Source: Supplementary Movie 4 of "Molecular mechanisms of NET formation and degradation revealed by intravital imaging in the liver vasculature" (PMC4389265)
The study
The authors infect mice intravenously with methicillin-resistant Staphylococcus aureus (MRSA) and use spinning disk confocal intravital microscopy of the exposed liver in anaesthetised mice to study NETs, which contain extracellular DNA, histones and proteases.

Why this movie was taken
To follow three NET components in the same field when DNase is given intravenously during imaging (2,000 U in the methods). The title card says 4 h post MRSA; the exact mouse strain is not stated for this movie. Bright green is Sytox Green, a cell-impermeable dye for extracellular DNA (hepatocytes can also be green by autofluorescence); blue is an Alexa Fluor 647 antibody to neutrophil elastase; red is an Alexa Fluor 555 antibody to histone H2A.X. The channels were recorded together but are shown one after another: part I DNA, part II elastase, part III histone, so the same period is replayed. About 10 min were recorded; a clock is printed at top right. Scale bar 20 µm.

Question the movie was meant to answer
How does each of the three signals behave over time when DNase is given?

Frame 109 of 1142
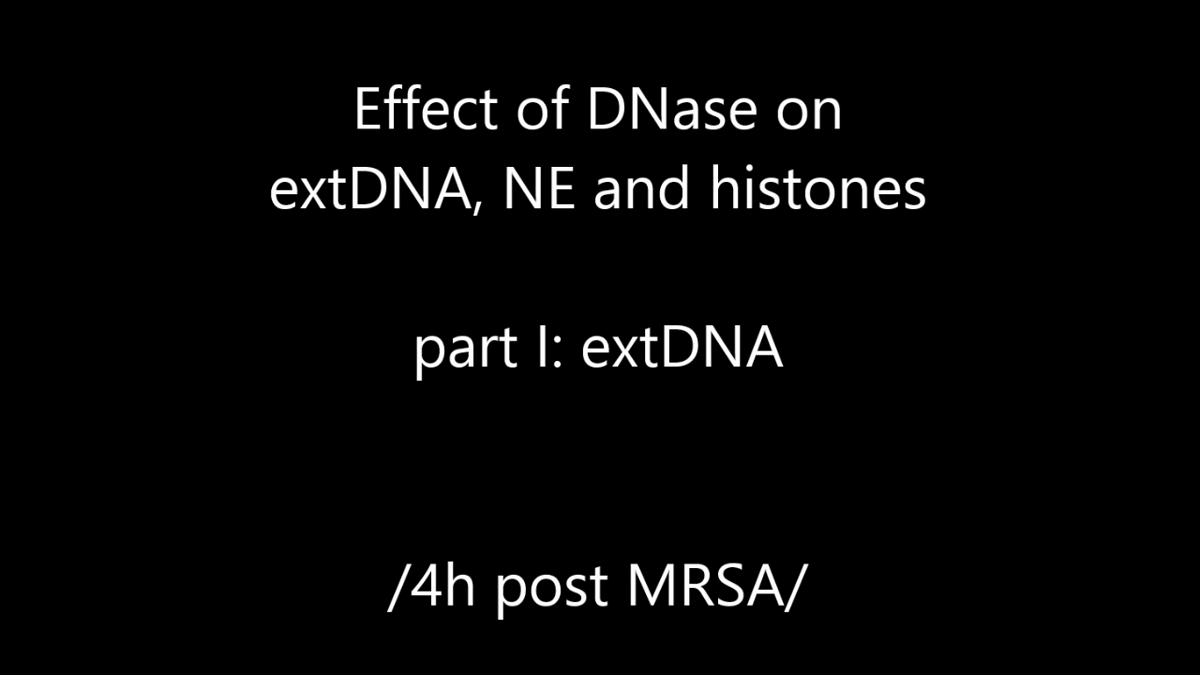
The system is the liver microcirculation of a mouse four hours into bloodstream MRSA infection. Blood percolates through sinusoids, narrow channels lined by fenestrated endothelium and patrolled by Kupffer cells, which capture circulating bacteria. Neutrophils are recruited and lodge in these channels, and some release NETs: decondensed chromatin, DNA wound on histones, carrying granule proteases such as neutrophil elastase. In other work, NETs trap bacteria under flow, but their histones and proteases also injure endothelium and hepatocytes.

The experiment asks what holds these parts in place. Intravenous DNase cuts the DNA backbone, so Sytox Green should lose its substrate as fragments wash away. If elastase and H2A.X are held only by DNA, they should leave with it; if they also bind the vessel wall directly, perhaps through charge, since both are strongly cationic, they could remain after the DNA is gone. Sytox loss alone would therefore not prove that a NET has been cleared.

This frame is only the title card, announcing extracellular DNA first and the 4 h time point. It shows no tissue, so the starting amount of NET material, and whether DNase has yet been given, cannot be judged.

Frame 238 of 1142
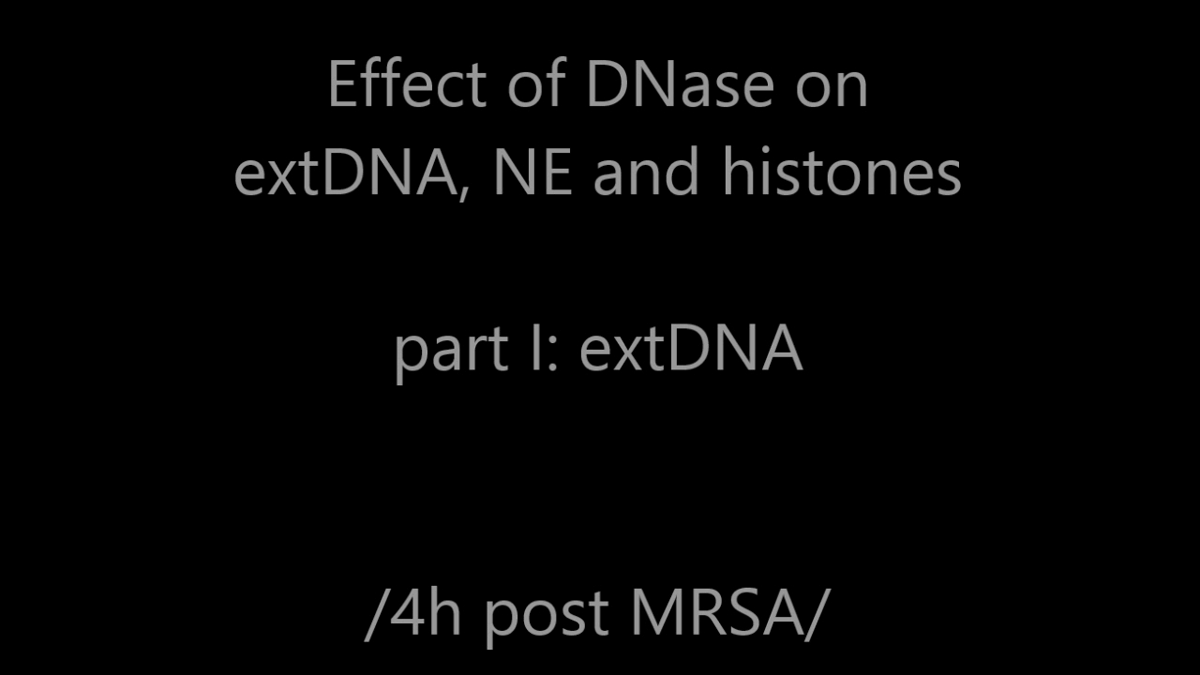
The liver has not yet come into view: this stretch is still the title card, now fading out, so no time has passed in the infected tissue and nothing can be said about NETs or DNase.

The first sequence will show Sytox Green alone, and what that dye can report is worth fixing beforehand. Because it cannot cross intact membranes, it marks NET DNA but also the nuclei of any dying neutrophil, endothelial cell or hepatocyte whose membrane has failed, while hepatocyte autofluorescence adds a signal that owes nothing to DNA. DNase in the blood should reach exposed, decondensed chromatin in the sinusoids most easily; compact nuclei inside dead cells would probably resist longer, and autofluorescence should not respond at all. A selective loss of bright intravascular material against a steady hepatocyte background would therefore point to digestion, whereas uniform dimming would suggest bleaching or focus drift.

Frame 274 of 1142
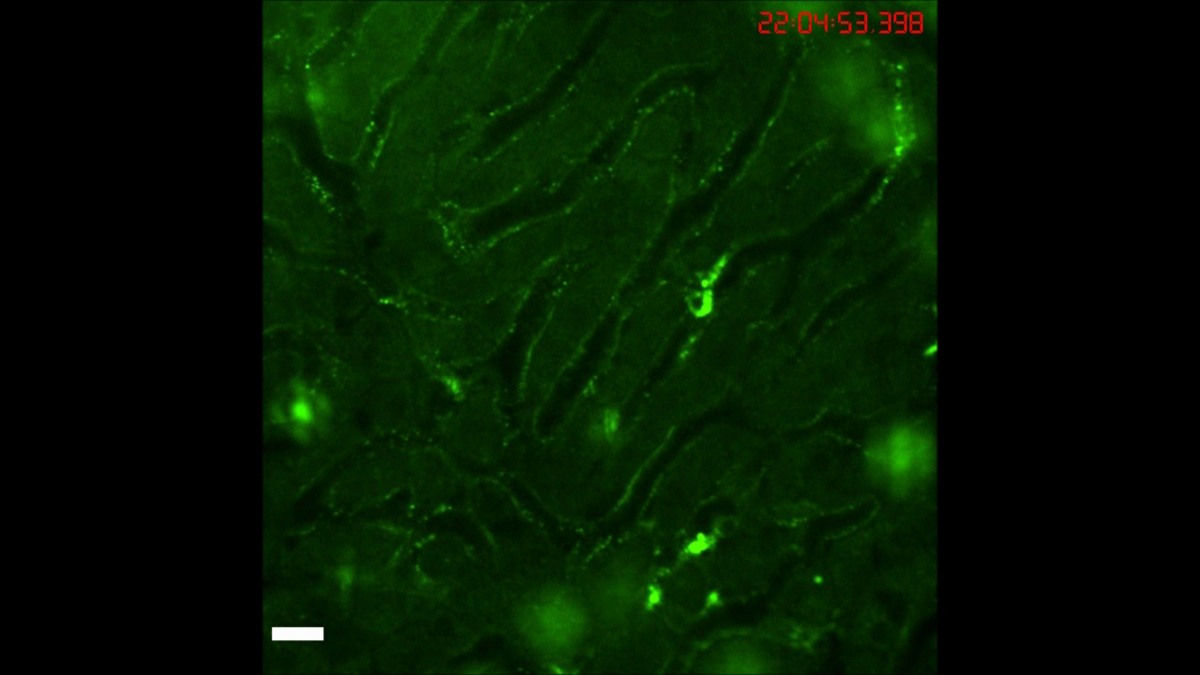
The infected liver now appears, with extracellular DNA held in its sinusoids, probably as the baseline before DNase has acted, although nothing in the frame marks the injection. Faintly fluorescent hepatocyte plates outline the sinusoids as dark, branching lumens.

The brightest Sytox Green deposits are few and local. One curls into a hook about the size of a cell and trails a strand along its sinusoid, and several clumps lie in neighbouring channels. An elongated trail suggests chromatin released by a lodged neutrophil and drawn out by flow, but a dying cell with a leaky membrane could look similar until elastase and H2A.X are seen at the same sites.

Fine dots also line many sinusoid walls. They are probably DNA fragments stuck to the lining: in two other infected livers filmed in this study, such wall beads appear only once Sytox Green is given, which argues against autofluorescent granules, and in the one given DNase they then largely disappear. Dye gathered inside lining cells remains possible. The broad hazy patches probably lie out of focus, so they are poor tests of digestion.

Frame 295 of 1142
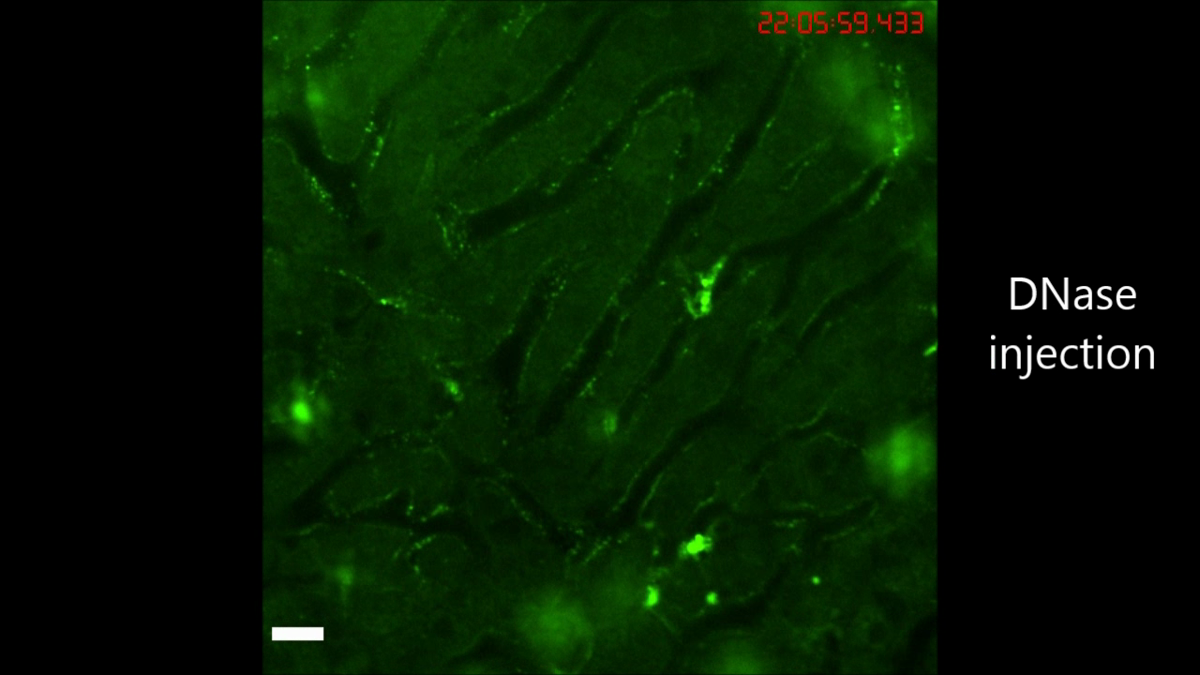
The extracellular DNA stays anchored in the flowing sinusoids for about a minute before the enzyme arrives: the hooked deposit, its trailing material and the neighbouring clumps keep their places and brightness until at least 22:05:47. This confirms the earlier frame as baseline and shows that flow and bleaching alone remove little over that time.

DNA then starts to leave within the 12 s that span the DNase cue, and it leaves unevenly, as expected if the enzyme cuts the most exposed chromatin first. The material trailing from the hook loses about two-thirds of its signal, the hook thins and loses about a fifth, and two small clumps lose roughly an eighth and a third, while the largest clump and the hazy patches hardly change. Dots along the walls also weaken and several lumens darken.

The liver slips sideways by less than 1 µm, starting just before the cue, so handling or the injected volume has probably moved it slightly. Hepatocytes keep within about a tenth of their brightness, however, so bleaching or a change of depth does not readily explain such selective loss. A brief surge of flow might have helped to flush loosened material.

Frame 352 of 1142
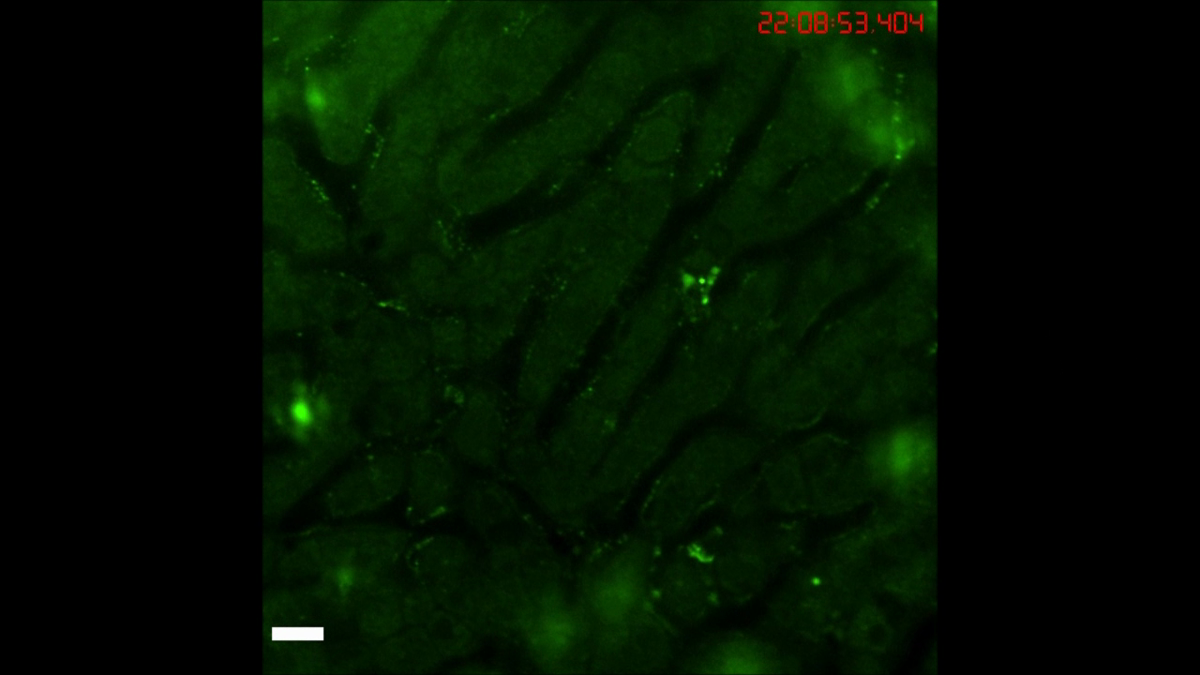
DNase is now digesting extracellular DNA in the sinusoids, and the loss is progressive and selective. The lumens keep nearly the same outlines over these three minutes while the deposits go. Two small clumps near the large deposit fade mostly within the first minute, while the large deposit loses about 70% of its signal and shrinks over about two minutes to a thin, curled remnant. The hooked deposit loses half, its remaining tangle breaking into separate bright points, as expected if the enzyme cuts exposed linking strands first and blood carries the fragments away. The surviving points are probably denser chromatin, shielded by histones or other bound protein. Dots along the sinusoid walls lose about half their contrast too, so much of that fine lining is probably DNA.

Hepatocyte background falls by up to about 30% in the middle of the field, so bleaching, clearing dye or a slight depth change contributes. In an infected liver of this study given no DNase, bright Sytox Green lost about a quarter in slightly over three minutes, well short of the loss at most deposits here. A bright body at the opposite side of the field also persists; it could be a compact dead-cell nucleus or autofluorescent material.

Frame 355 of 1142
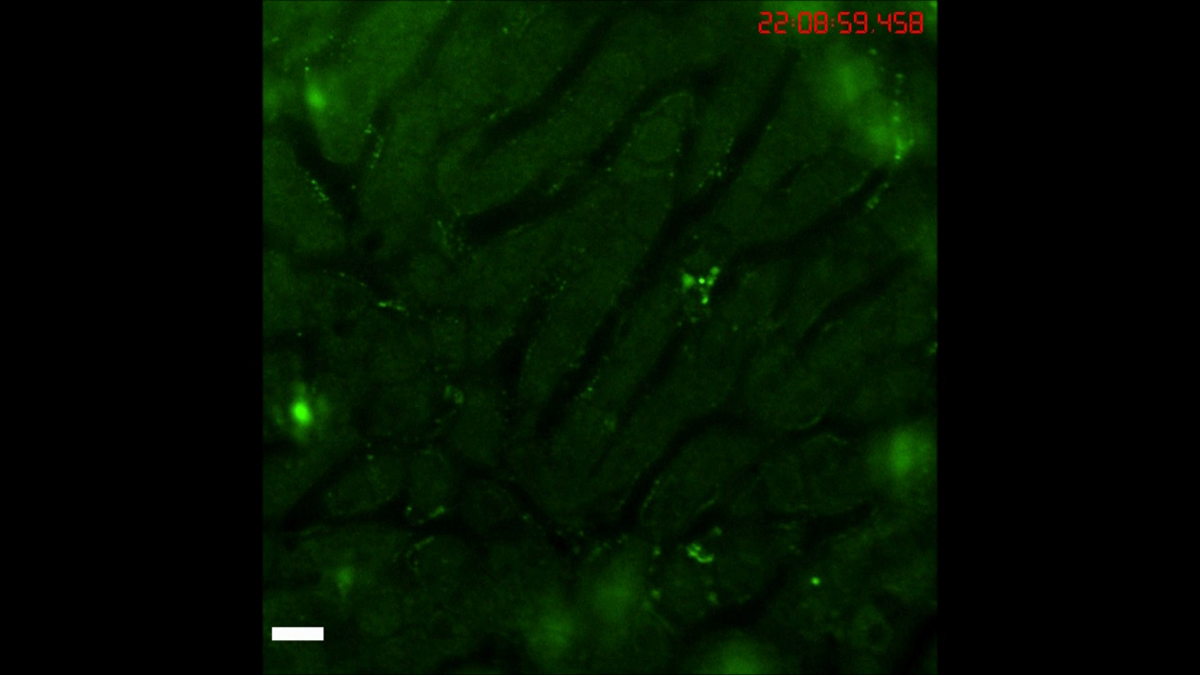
The extracellular DNA shows no clear further loss over these six seconds. The separate bright points left from the hooked deposit and the thin curled remnant farther along keep their shapes and places, and the slight differences in brightness are no larger than flicker between frames. This interval is too short to tell whether digestion has reached a plateau or is continuing slowly.

What the remnants do show is that they stay put although the strands that seemed to link them have gone. They are therefore probably held locally, by protein bound to the endothelium or by a cell lodged there or that has engulfed the material, rather than by a continuous DNA web. Sytox Green alone cannot tell these apart; elastase and H2A.X at the same sites could show whether NET proteins are part of what remains.

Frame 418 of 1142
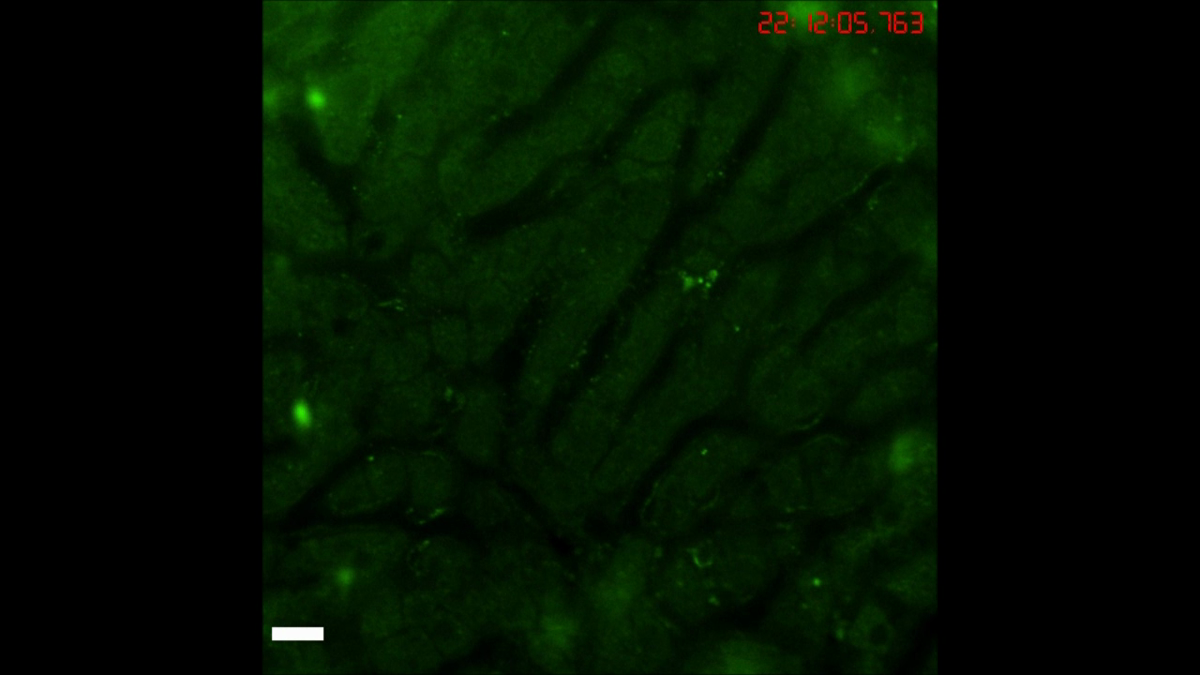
The DNase response has slowed to a gradual tail, leaving a small residue of extracellular DNA that digests poorly. Over these three minutes the hooked deposit loses about half of what was left, mainly its lowest points within the first 90 s or so, while its core cluster dims but holds its place. The curled remnant fades to a faint loop, and dots along several sinusoid walls weaken or vanish, so some of that lining material was probably DNA accessible to the enzyme. The easily cut strands probably went first; what remains may be chromatin compacted or shielded by bound protein, or sheltered in a cell.

Hepatocytes in the middle of the field stay equally bright over the same period, so bleaching is now a poor explanation. Not all of this late loss need be digestion, though. Hazy out-of-focus patches dim too, and a few new points come into view, suggesting a small depth drift. The bright body across the field now looks like a sharper oval about 10 µm long, which fits a dead-cell nucleus, but it dims by about a third, through this drift or through slow digestion; autofluorescence remains possible.

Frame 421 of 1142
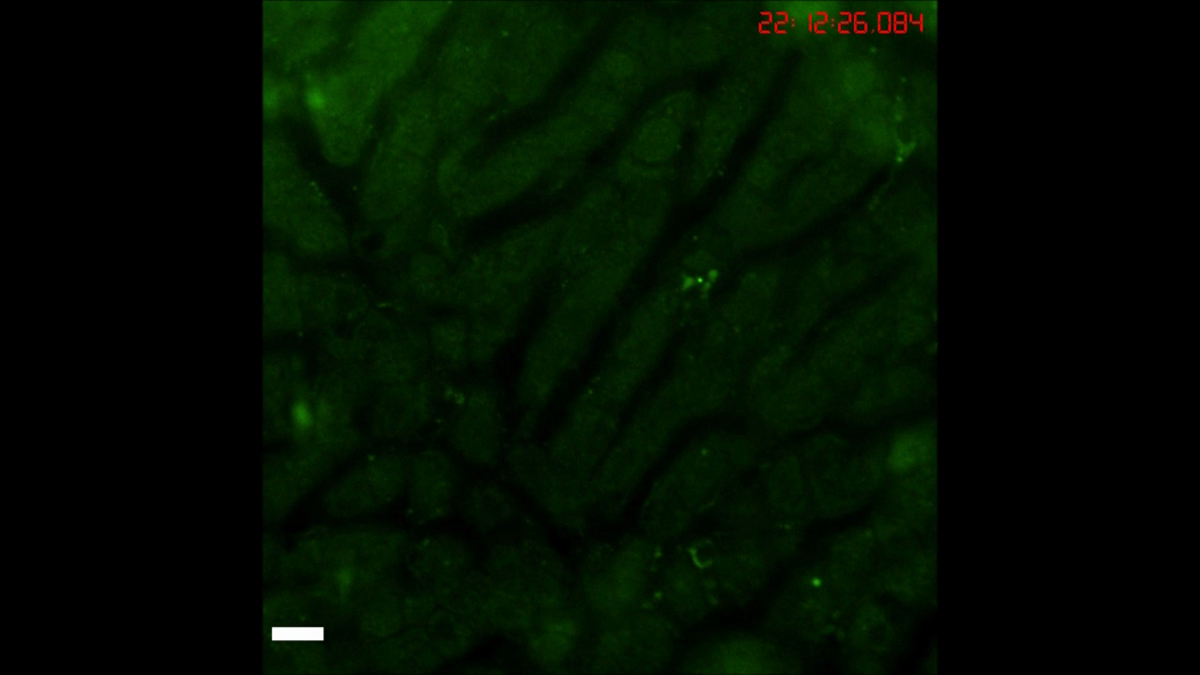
The tissue most likely shifts in depth here, so most of this sudden change should not be read as DNA digestion. Within one 14 s gap, about twice the usual spacing, the compact bright ovals on one side become dim and blurred, short wall-lining streaks fade and hepatocytes darken by a fifth to a third. A branched deposit beside a sinusoid on the opposite side meanwhile turns from haze into sharp strands and dots. DNase could not both erase and reveal material in one step; a tilt or refocusing of the liver could. In the next 6 s hepatocytes and lumens brighten part of the way back together, while the new pattern of deposits stays, as expected if the view is still settling.

The core of the hooked deposit and the curled remnant hold their shapes across the shift, so this residue still resists the enzyme after more than six minutes. If the newly sharp strands are DNA, digestion is also incomplete at other depths. The persistence of the bright oval, cited earlier as evidence against bleaching or drift, now looks like a weak control because its brightness depends strongly on focus.

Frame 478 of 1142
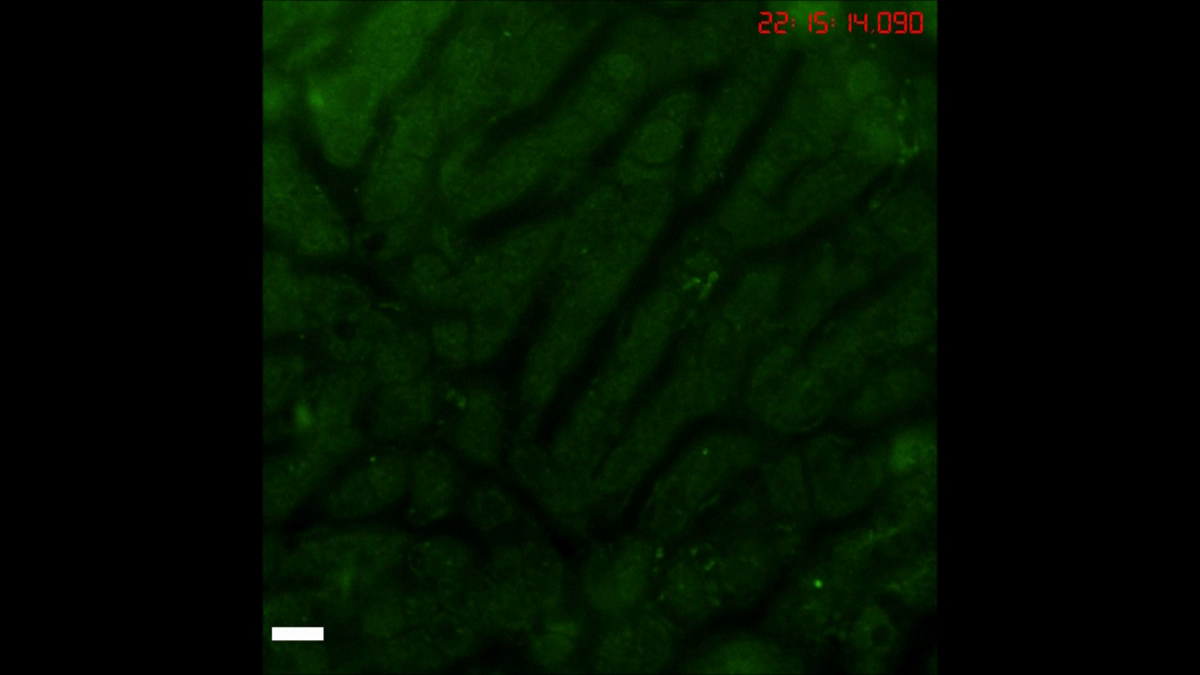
The residual extracellular DNA keeps yielding to DNase, so it was slowly digestible rather than truly resistant, as I suggested earlier. The curled remnant dims and breaks into separate dots, mainly in the first 90 s or so, while the hooked deposit's core fades more gradually to faint fragments, its brightest point gone by just over nine minutes after the injection was announced. Slow loss at fixed sites fits an enzyme working through chromatin that is compacted or shielded by protein.

Hepatocyte autofluorescence holds steady or rises slightly over the same period, so bleaching is a poor explanation. Depth drift is not excluded: the branched deposit loses its sharp form, while faint wall streaks and dark round hepatocyte nuclei become clearer elsewhere. One compact point stays bright, which could be protected DNA or autofluorescent material.

Most of the original intravascular DNA signal has now gone, but this says nothing yet about whether elastase and histone left with it.

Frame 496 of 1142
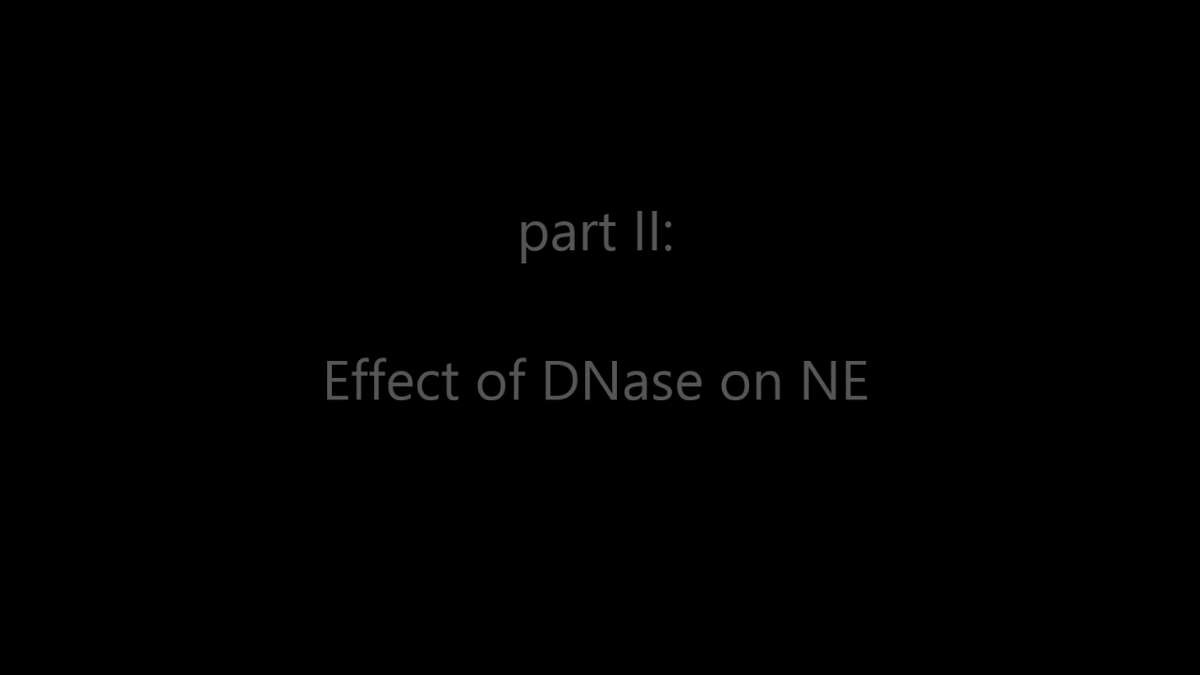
The liver is out of view while a title card introduces neutrophil elastase (NE), so nothing new has happened in the tissue. The next sequence returns to the start of the same ten minutes, before DNase, and follows the protease instead of the DNA.

Intact neutrophils store elastase in granules that the antibody should not reach, so it should mark mainly released or surface-bound enzyme; it reports the protein's presence, not its activity. The useful test is at the hooked deposit and the curled remnant. If DNA is elastase's only tether, elastase there should fade over the same first two to three minutes. If it remains, it is probably held by endothelium, by a lodged cell or by residual chromatin.

Sudden changes at the injection, or at the depth shift over six minutes later, would be weak evidence either way, because both channels share the same tissue movement.

